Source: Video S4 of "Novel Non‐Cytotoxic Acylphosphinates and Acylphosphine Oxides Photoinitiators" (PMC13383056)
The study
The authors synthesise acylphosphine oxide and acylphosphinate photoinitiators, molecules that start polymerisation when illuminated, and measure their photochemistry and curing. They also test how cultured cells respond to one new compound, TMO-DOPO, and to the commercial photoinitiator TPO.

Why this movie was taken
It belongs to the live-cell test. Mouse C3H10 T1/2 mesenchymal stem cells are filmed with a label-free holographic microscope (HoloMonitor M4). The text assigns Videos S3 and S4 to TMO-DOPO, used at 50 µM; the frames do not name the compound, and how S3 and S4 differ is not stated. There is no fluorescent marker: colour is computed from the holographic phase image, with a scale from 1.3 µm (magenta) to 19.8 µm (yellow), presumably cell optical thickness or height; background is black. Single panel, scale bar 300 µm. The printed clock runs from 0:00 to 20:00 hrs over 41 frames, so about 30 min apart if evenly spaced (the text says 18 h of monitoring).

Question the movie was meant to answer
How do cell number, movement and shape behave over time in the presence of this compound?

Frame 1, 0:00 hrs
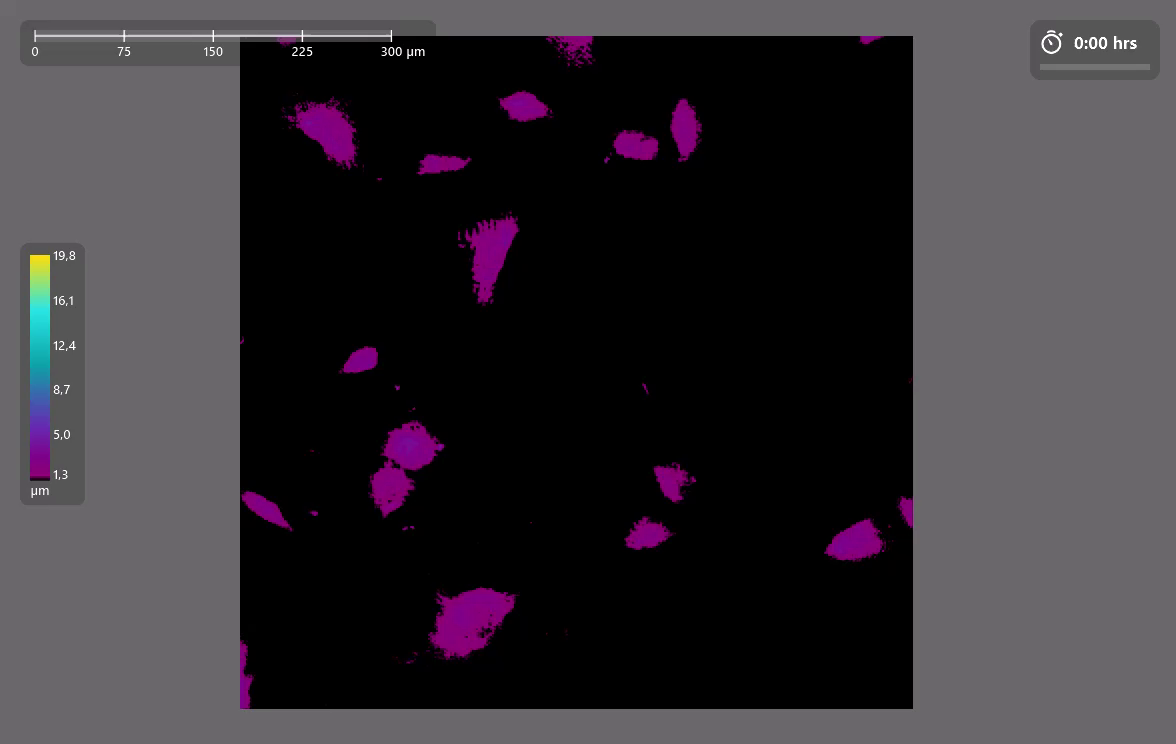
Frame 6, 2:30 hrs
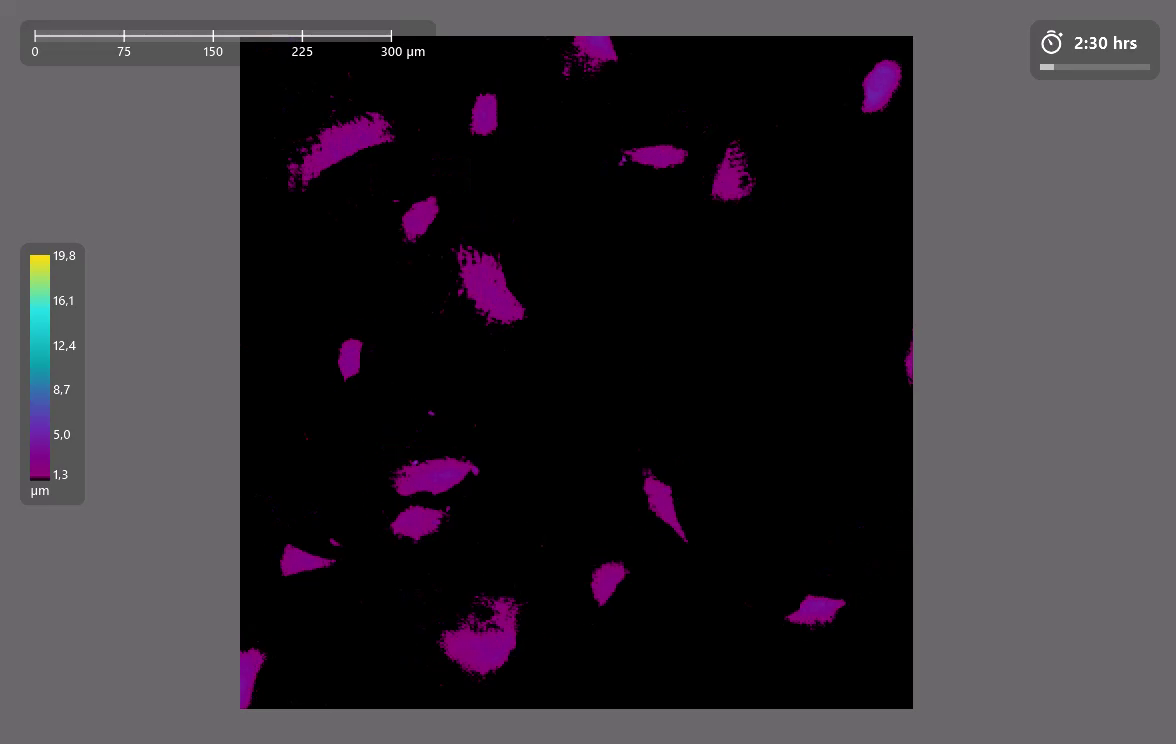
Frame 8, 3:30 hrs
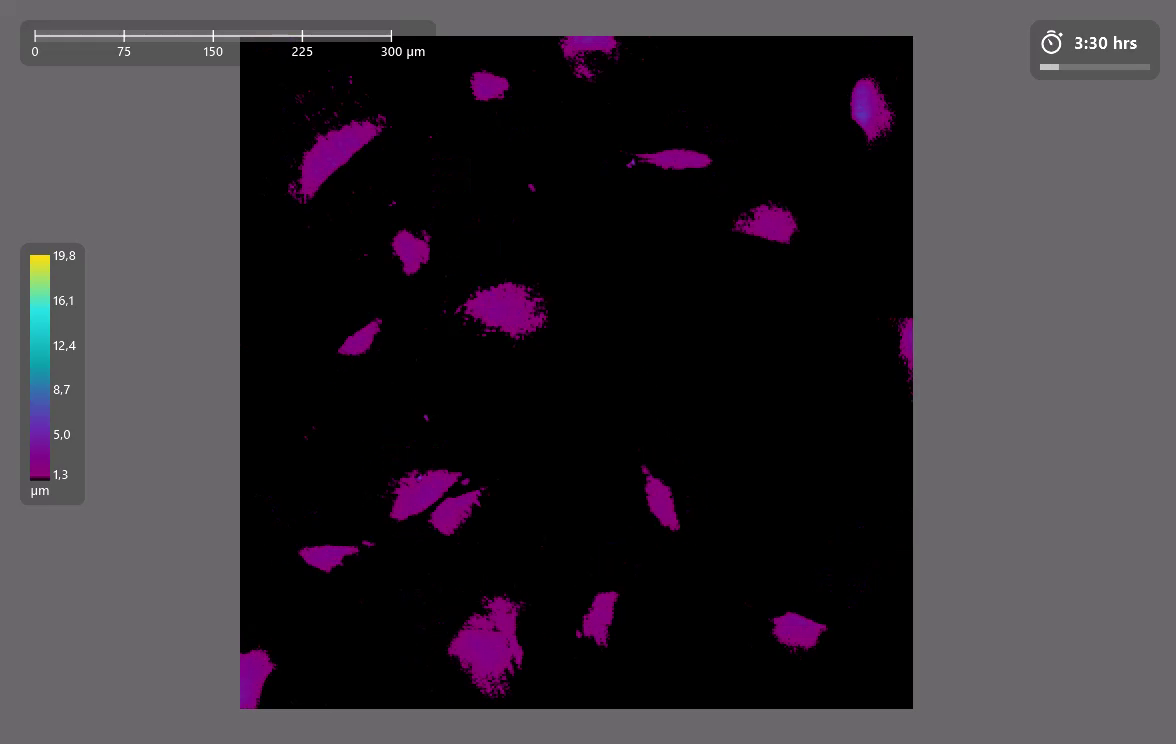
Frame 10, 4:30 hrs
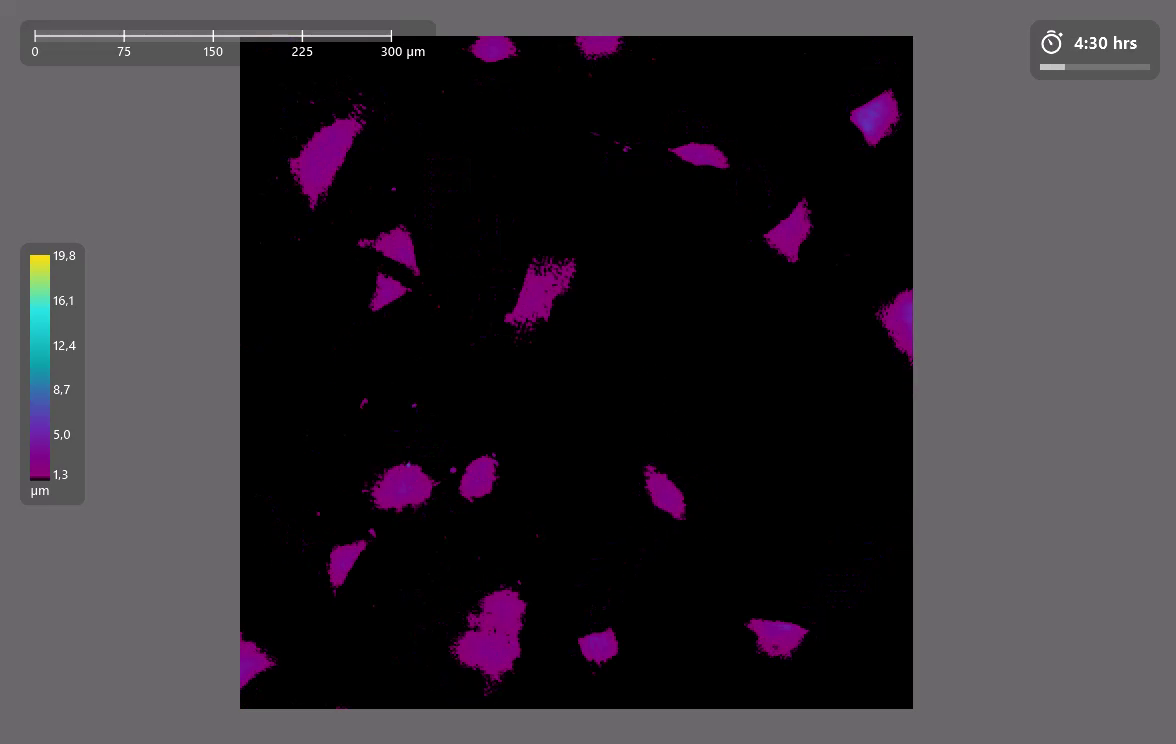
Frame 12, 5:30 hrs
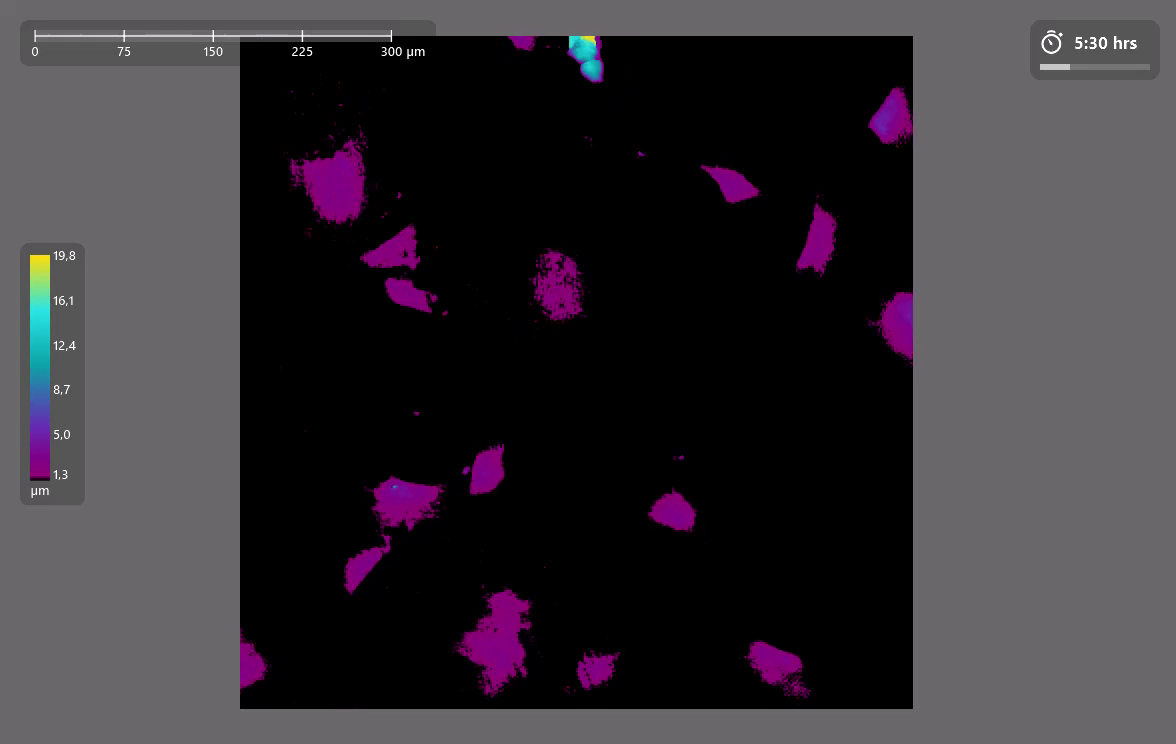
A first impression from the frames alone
The pair touching at the start travels together for 15 h, rounds in the same half hour, then meets opposite fates. Seen: the larger and smaller members can be followed through nearly all displayed frames. They separate and realign, both shift about 120 µm in the same overall direction, stay within about 100 µm of each other, and both change from flat at 14:30 to tall at 15:00. By 16:00 the smaller is a doublet that divides; the larger is one broad cell. Established: sister cells often have correlated cycle times. Inference: they may be sisters, as Note 0 guessed but later notes did not follow up. If so, the same cycle timing ended in one normal and one failed division. Their clearly unequal size would then point to an earlier unequal division or to unrelated cells.

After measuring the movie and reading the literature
Touching cells round together; the bigger fails to split
In one film, two mouse cells that touch at the start round up in the same half hour 15 hours later and only the smaller one splits, but nothing shows that they are sisters: the one that fails carries nearly twice the material throughout, and a third cell keeps it company just as closely.

Three things this finding needs cannot be tested here: whether the two cells are sisters (birth precedes the film), whether the larger is polyploid (no nuclear label), and whether the compound matters (no untreated film).

What was seen is real, in one pair. I followed both cells through every half-hour frame without a swap. They stay 28-104 µm apart, are flat at 14:30 and both tall at 15:00. At 15:30 the larger is three-lobed while the smaller is still a ball; at 16:00 the larger is one broad cell and the smaller a doublet that gives two cells. The larger stays single to 20:00. It keeps 0.55-0.67 of its rounded displayed volume after respreading, like the summed daughters of the smaller (0.60-0.65), so no large part is seen to leave.

The sister reading is unsupported rather than excluded. The larger cell holds a median 1.89 times the displayed volume of the smaller over 30 frames; 0 of 4 other post-division pairs has a median even reaching 1.59. Against this, single frames of such pairs reach 1.57 and 1.90, and an unassignable cluster 2.14. Companionship is ambiguous. The pair is among the closest of 11 nearby pairs, but it also starts closest, its headings differ by 53°, and a third cell has a smaller median distance to the larger cell (59 against 67 µm), ends nearer, and rounds 2.5 h later.

Timing does not decide it. Two of 21 interior mitosis pairs coincide, with 1.0 expected and P = 0.22 for two or more; the other coincident pair is about 580 µm apart. A pair chosen beforehand would share a frame about once in 41, which remains in favour of kinship or local synchrony.

The more interesting thread is failure itself. Two of 7 interior mitoses, this cell and one at 12:00, end as one cell, and they are the two largest (chance 1 in 21, noticed afterwards). Two edge cells with large, unreliable values divided; counting them removes the link. Doubled content and multipolar cleavage are my inference, and blebbing or slippage could give the same single intermediate frame.

The paper's text passages, Figure 7 and supplement text describe normal proliferation and plot pooled tracks and counts, without lineages or outcomes; the S42 image could not be opened. Multipolar division of tetraploid mouse cells is known (PMC3208627), and correlated sister timing is known (PMC6299096). Only this instance is new.

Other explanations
1. Sisters with shared cycle timing and opposite fates: about 18%. For: contact at 0:00, same-frame rounding, staying near; sister cycle times correlate (0.73 in PMC6299096). Against: persistent 1.9-fold volume gap (0 of 4 other pairs has such a median), C is as close a companion, B-like newborn size of only B. Birth not filmed, so untestable.
2. Neighbours locally synchronised by contact or by the medium change: about 12%. For: medium changed just before imaging; divisions bunch at 12:00-15:30. Against: C is 2.5 h later; another close starting pair at upper right (44 µm apart, judged by eye) has one member tall at 7:30 while its neighbour is not; counts fit the chance null.
3. Tracking swap or display artefact: about 2%. Against: continuous half-hour paths; A keeps its bright specks into rounding.
4. For A's fate only: mitotic slippage or blebbing rather than regressed cleavage, about 25%. Only one intermediate frame exists. Death is unlikely: A respreads and stays spread 4 h.

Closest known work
Nearest: PMC3208627 (opened, passages): tetraploid mouse cells enter mitosis, and 15-18% of control tetraploid 3T3 cells divide multipolarly. Same: kind of event inferred for A. Differs: ploidy was induced and DNA imaged there. 
PMC6299096 (opened, passages): sister division times correlate 0.73, and unrelated cells equally close do not share fate as much. Same: sister timing. Differs: known kinship, human colon cancer. 
PMC6721694 (opened, passages): failed cytokinesis, slippage and fusion yield polyploid cells that divide multipolarly; heat-stressed human cancer cells. 
PMC4891019, PMC5355243: abstracts in search only. 
What is left as new: only the instance, 2 of 7 interior mitoses ending as one cell in a C3H10T1/2 film assigned to TMO-DOPO.

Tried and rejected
Stage correction from specks: too few supporters. First automatic tracking merged A and B and jumped to C. An earlier statement that post-division pairs differ by only 1.07-1.38 was too narrow and is withdrawn: more frames and pairs reach 1.57 and 1.90. Size as a general predictor of failure: holds for 2 of 7 interior events, not when edge events are included. Volumes in S3: not comparable, scale saturates. Known-sister timing control: none available.

